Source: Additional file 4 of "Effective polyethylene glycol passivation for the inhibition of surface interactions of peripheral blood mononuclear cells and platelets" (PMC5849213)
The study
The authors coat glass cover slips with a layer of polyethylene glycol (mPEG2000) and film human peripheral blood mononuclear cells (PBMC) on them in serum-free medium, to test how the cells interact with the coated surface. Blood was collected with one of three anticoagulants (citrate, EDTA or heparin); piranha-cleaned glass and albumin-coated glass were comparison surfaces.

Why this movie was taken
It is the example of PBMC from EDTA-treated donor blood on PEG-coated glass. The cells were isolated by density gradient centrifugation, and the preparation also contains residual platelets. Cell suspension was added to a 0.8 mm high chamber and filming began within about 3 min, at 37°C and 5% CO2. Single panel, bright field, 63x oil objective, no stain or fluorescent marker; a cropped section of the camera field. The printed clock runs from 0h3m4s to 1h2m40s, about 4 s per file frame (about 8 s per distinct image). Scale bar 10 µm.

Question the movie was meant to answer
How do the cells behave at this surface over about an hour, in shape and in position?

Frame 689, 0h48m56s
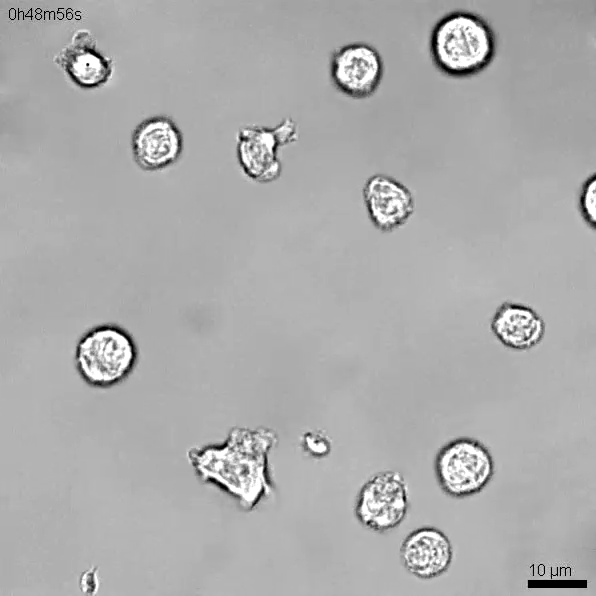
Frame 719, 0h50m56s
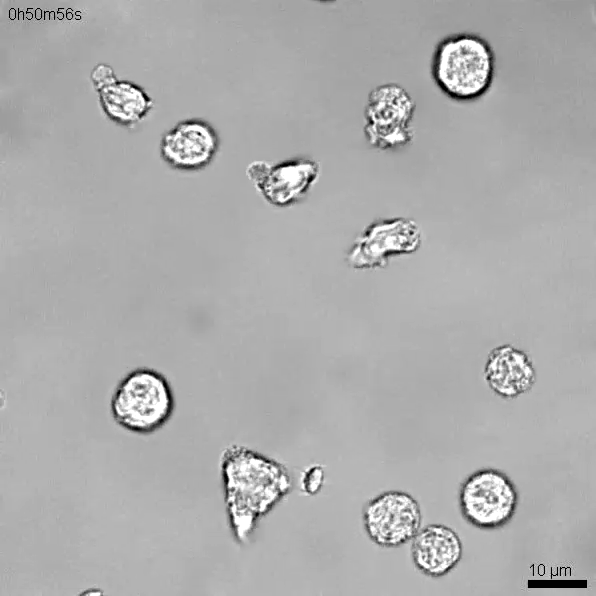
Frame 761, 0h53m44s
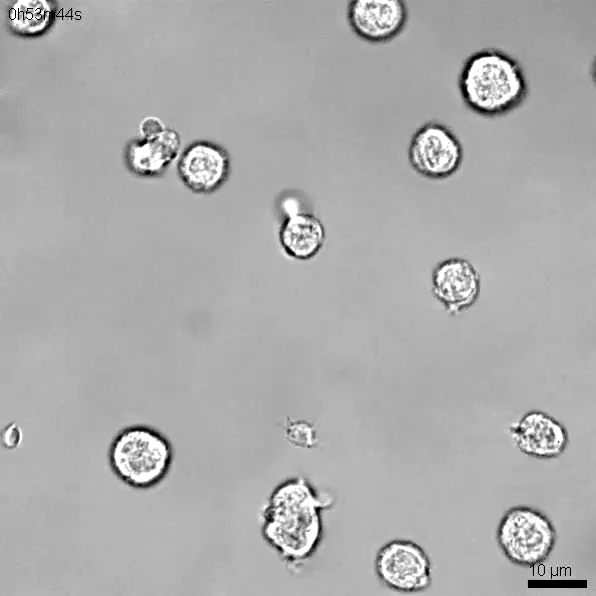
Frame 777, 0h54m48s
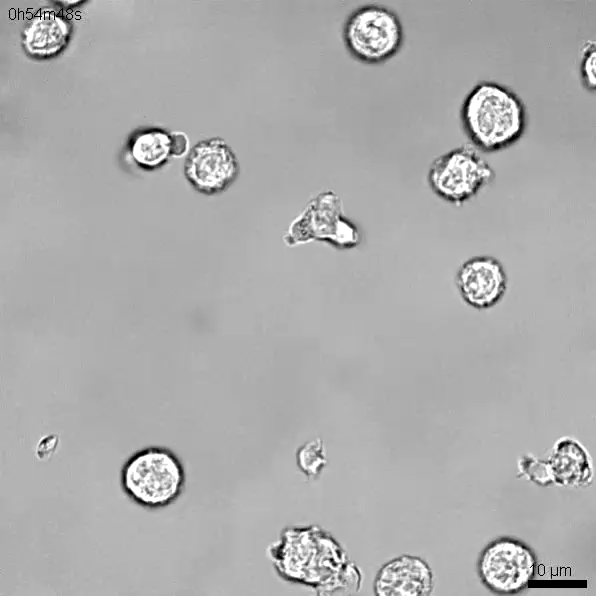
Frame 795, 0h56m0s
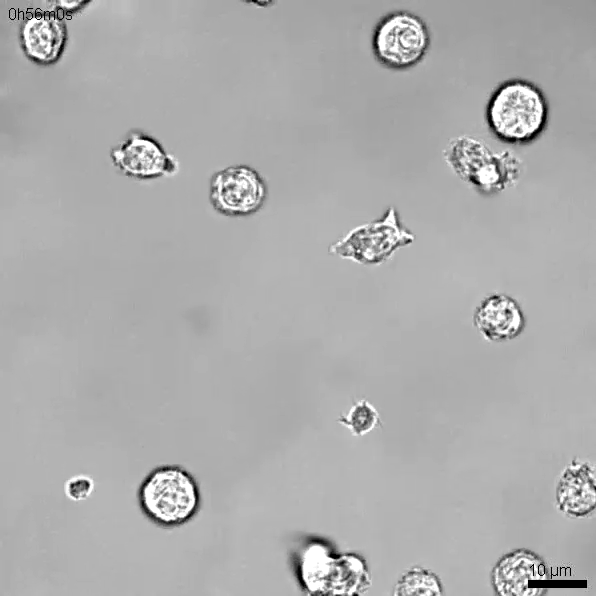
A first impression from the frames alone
A knob travels around a detached cell in one apparent direction, resembling circus movement. Seen: in the sampled frames the knob lies below left of the body at 52.4 min, above it at 53.7, to the right at 54.1 and 54.8, and slightly below right at 56.0. That is more than half a turn in under 4 min, in one apparent sense. The notes read these shifts as whole-cell swivelling. Known: some non-adherent cells move a bleb around their margin ('circus movement') as the membrane detaches and a new cortex re-forms beside it. A free cell of about 4 µm radius also rotates thermally, but a quarter turn in about 30 s (note 15) is larger than the typical Stokes-Einstein expectation. Inference: either the bleb travels over the cortex, or the body is turned by flow or its own activity. The background predicts none of these. Coarse sampling could hide reversals or a replaced knob.

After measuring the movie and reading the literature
Knob swings back and forth, not circling
A tail-like knob on a floating white blood cell swings through more than half a turn in about a minute and a half, but over ten minutes it swings both ways instead of circling; whether the whole cell turns or the knob slides along it could not be separated.

Two things could not be tested first: whether the body turns with the knob, because the body reshapes too much between 8-s images for its texture to be matched, and what the knob is, because nothing is labelled. The authors recorded at 1 frame/s, which might settle the first.

The knob itself is real. In this one cell a grey, smooth, necked ball was placed in 71 of 76 distinct images over ten minutes. In the reader's window it turned a net 241 degrees clockwise, with 210 degrees in 88 s. The size of the swing and the single knob are as the reader thought.

The single direction fails. The knob moved 120 degrees counter-clockwise before the swing and 178 degrees counter-clockwise after it. Steps were 33 clockwise and 34 counter-clockwise, and the ten-minute net was +7 degrees. Back-and-forth motion is what the reader said would refute circus movement. One hand-picked cell in each of the two other PEG movies swings both ways too. I did not measure knobs on glass or albumin.

The knob's size fits a lymphocyte uropod, the rear projection of a polarised cell. By eye, the fast swing follows a change of front: a new protrusion grows beside the knob, and the knob ends up on the other side. The measurements support this only weakly. The protrusion was opposite the knob in 8 of 15 images, and the body did not move away from the knob. In the citrate cell the knob later swelled into the body, which a fixed rear should not do.

Passive turning remains a serious rival. Over 8 s the motion is what thermal rotation predicts. None of five rounded cells swung 210 degrees in 88 s, though unscored steps bias that low. In 4,000-run simulations such a swing is rare (0.1-0.5%) for a 4 um cell tilting up to 30-45 degrees, but reaches 5.5% at 60 degrees and 16% for a smaller cell. The cell was also chosen for its swing. Flow is unlikely, since a neighbour did not turn with it.

I therefore favour a free, polarised cell turning partly passively and partly by changing its front, at about 0.55, with thermal turning at 0.28 and circus movement at 0.05. The source paper's text and Figures 6-8 deal with spreading and displacement and do not mention it. Uropods, unstable polarity and swimming amoeboid cells are known; this is an ordinary new case.

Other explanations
1. Thermal rotation of a cell with a fixed knob, about 0.28. For: 8-s SD 16.8 deg against 14 deg for 4 um radius at assumed 0.7 mPa s, and 11-25 deg RMS in five rounded cells. Chance of a 210 deg change in 88 s somewhere in 10 min (4,000 runs each): 0.1-0.5% at 4 um with tilt up to 30-45 deg, 5.5% with tilt up to 60 deg, up to 16% at 3.6 um and 60 deg; near 0-0.2% with halved diffusion. Total range is unremarkable (P up to 0.50). The cell was selected for its swing. So thermal turning is disfavoured, not excluded; tilt was not measured.
2. Circus movement, a bleb travelling one way in the cortex: about 0.05. For: 210 deg in 88 s, part of it non-rigid. Against: two reversals, 33 versus 34 steps, +7 deg net in 10 min, long-lived neck.
3. Persistent knob sliding over the cortex both ways: about 0.05; untested because the texture test failed.
4. Flow or stage rotation: about 0.01; neighbour about 8 um away shows no matching turn in 749-769.
5. Knob replaced by another: about 0.03; seen in every 8-s image of the fast swing, exchange within the 58 deg step not strictly excluded.
6. Attached platelet: about 0.03; no stain.

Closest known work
Nearest opened: PMC2276041 (passages), review of T-cell migration: uropod about 3-5 um long and up to 3 um wide; oscillating, random headings in 3D collagen. Same: knob size and changing heading. Differs: cells in matrix, no knob angle on a free cell.
PMC2808253 (opened at passages): microtubule-depleted T cells turn often and lose a stable uropod. Differs: drug-treated, on ICAM-1, uropod transient.
PMC3212573 (passages): detached Dictyostelium keep making pseudopods and swim persistently. Differs: no swinging knob.
PMC12148041 (passages): fly fat body cells swim by random walk; suggests lack of adhesion fails to reinforce polarity; cites T-lymphocyte swimming (Aoun 2020, PMC7499394, could not be opened).
PMC9090490: abstract opening only; T-cell shape with uropod in 3D matrix.
Two searches for circus movement gave no direct match.
Left as new: only an 8-s angle trace of one such knob on PEG, with two shorter traces.

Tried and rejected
Body-texture rotation: recovers synthetic 20, 60 and -90 deg turns and scores a rounded neighbour (74% of steps above null) but fails on the knob cell. Dark-granule tracking jumped between features, dropped; the citrate cell's granule stays near the neck, which does not separate turning from sliding because it may belong to the knob base. First thermal simulation had only 120 3D runs; repeated with 4,000 and a range of tilts, which weakened the case against thermal turning. First heparin crop missed the cell, redone. BSA and glass not measured.

